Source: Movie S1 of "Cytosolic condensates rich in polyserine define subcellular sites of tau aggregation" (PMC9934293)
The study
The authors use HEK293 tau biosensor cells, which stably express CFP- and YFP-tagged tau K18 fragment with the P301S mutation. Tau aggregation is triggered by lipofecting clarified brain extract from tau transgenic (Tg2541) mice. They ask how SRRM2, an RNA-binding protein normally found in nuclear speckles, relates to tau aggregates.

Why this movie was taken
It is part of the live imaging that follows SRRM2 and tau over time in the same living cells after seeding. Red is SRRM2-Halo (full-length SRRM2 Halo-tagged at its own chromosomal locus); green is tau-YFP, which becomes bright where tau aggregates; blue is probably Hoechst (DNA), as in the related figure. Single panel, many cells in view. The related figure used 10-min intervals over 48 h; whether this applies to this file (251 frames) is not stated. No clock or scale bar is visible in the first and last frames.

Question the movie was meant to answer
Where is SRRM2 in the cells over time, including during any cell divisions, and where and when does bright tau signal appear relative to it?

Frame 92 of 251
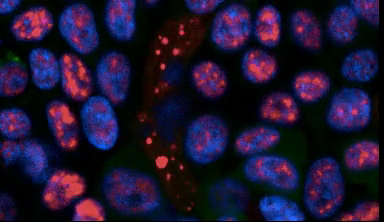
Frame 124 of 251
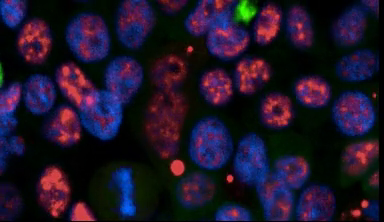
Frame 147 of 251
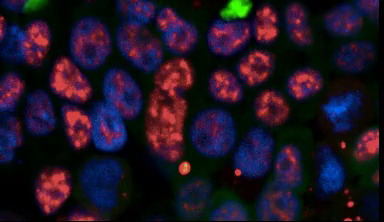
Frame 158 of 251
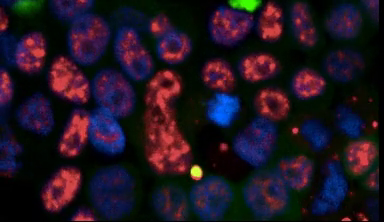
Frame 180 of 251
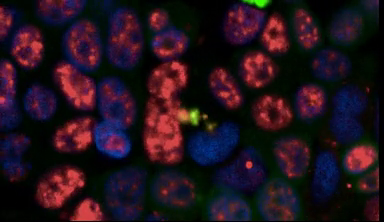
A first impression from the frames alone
Both clear tau-on-SRRM2 conversions follow apparently abnormal mitoses. Frames: the large cell splits its DNA unevenly, but its two masses stay pressed together and later form one waisted nucleus. Its neighbour stays condensed from about frame 149 to 158, and by frame 164 only one nucleus is seen, with no anaphase or sister. These two cells make the SRRM2 foci that gain bright tau. The far-edge cell separates two daughters and holds diffuse tau plus foci without bright tau; the cell at metaphase in frame 124 behaves similarly. Inference: failed cytokinesis or mitotic slippage may leave larger foci, a pooled cytoplasm or longer seed exposure, making conversion likelier than after ordinary division. Only two positive cells and one optical plane, so a hidden sister is possible.

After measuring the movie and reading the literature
Some tau clumps follow faulty cell divisions
In hand-picked movies, tau clumps formed on droplets left from cell division in five cells, of which three left division abnormally, one probably did and one could not be judged, but a sixth cell failed to divide without such clumps, so a causal link is untested.

The decisive tests are missing: there is no unbiased count of divisions, no depth information and no membrane marker. What follows is a count of a few cells in movies chosen by the authors.

The proposal joins two claims: both Movie S1 cells that build bright tau on SRRM2 foci divided abnormally, and abnormal division makes conversion likelier. The first holds for 1 of 2 cells. The large cell forms a branched plate, pinches around its chromosomes, and its halves rejoin; two touching DNA masses later share a waisted outline. Its largest focus stays free of tau until about frame 143, then reaches 0.73 at 157.

The neighbour stays condensed for about ten frames, but at 158-160 the DNA moves right and leaves a rounded, DNA-free lobe apparently pinched off. Foci form in the lobe and beside the nucleus, and both groups gain tau. This suggests partition with a sister nucleus out of plane or lost. No second nucleus was found, and DNA content could not decide because that measure failed in a comparison cell. The far-edge division, offered as normal, ends with two nuclei pressed together.

Across the movies opened, five dividing cells converted: three left mitosis abnormally (S1 large, S7, S11), one probably did (S4), one is undecided. The S4 cell shows a multi-armed plate and two nuclei, drawn as one cell in Fig. 4C. S7 exits with one nucleus, although a pale patch precedes its large foci. S11 reforms one lobed nucleus, but filming starts late, and only one of two foci converts.

Against cause: an earlier S7 cell also exits as one nucleus, and its foci disappear without tau. Far-edge foci persist without tau. Delays differ widely between cells. In S3 a speckle converts without visible host mitosis, and speckles account for more counted aggregates than mitotic granules.

I therefore favour frequent faulty mitosis plus selection of showcased cells. A real effect remains possible: a paper seen only in abstract derives abscission checkpoint bodies from such granules after mitotic errors. Neither the source passages read nor the biosensor study opened scores division outcome against conversion on these granules. Fig. S3 was read by legend only. The useful next test is to follow every mitosis in seeded cells, scoring exit outcome and granule lifetime separately.

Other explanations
(1) Abnormal exit raises conversion, perhaps through longer-lived granules: about 25%. FOR: S1 large cell; S4 (multi-armed plate, two nuclei, two foci, both converting, later a tau bridge); S7 (no anaphase seen, one nucleus, tau with foci at 54-55); S11 (one lobed nucleus). AGAINST: the S7 failed exit without conversion; persistent tau-free far-edge foci; no common delay (at exit in S7, 55-60 frames later in S1); S7 has a pale patch in the mitotic cell already at 48 and 51, so tau there may precede the large foci; S11 filming starts with DNA already condensed and uses a fragment (SRRM2ct), and only one of its two foci converts; S4 does end with two separate nuclei.
(2) Chance or unseen differences in seed uptake: about 15%. FOR: five converters only. Reporter level does not sort cells (neighbour 0.019-0.043, far edge 0.009-0.017, frame-124 cell 0.065-0.079; values in SRRM2-rich cells are biased down).
(3) For the neighbour alone, slippage: about 20%; the pinched-off lobe argues against it, the missing second nucleus for it.
(4) Damage from Hoechst and repeated light causing bad mitoses: a plausible contributor, not testable here.

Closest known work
Nearest opened: PMC9934293 (source): same conversion of mitotic granules; division outcome not scored in passages read. PMC12934672 (opened, keyword passages): same kind of biosensor; relates mitosis to NUCLEAR tau aggregates (about 20% after mitosis, 80% without); does not score cytokinesis failure. Abstract opening only, not opened: PMC8437436 (abscission checkpoint bodies derive from mitotic interchromatin granules when mitotic errors hold the checkpoint; no tau), PMC12926022 (polyserine assemblies act as tau sites partly by localising seeds), PMC13672370 (slippage gives unstable nuclei; no tau). Left as new: only the co-occurrence, in 3 to 4 of 5 showcased cells, of abnormal exit and conversion.

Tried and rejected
Integrated DNA as a test of partition: failed its own check in the frame-124 cell and depends on threshold. Low-intensity Hoechst search for a hidden sister: nothing seen, not proof of absence in one plane. Focus size: does not sort the cells consistently (far edge 43-46 px negative, neighbour 3-51 px converting at frame 166, large cell 99-151 px converting). Reporter level: does not sort them. Frame duplication or splicing: none seen. An unbiased count of every mitosis in all movies was not done.

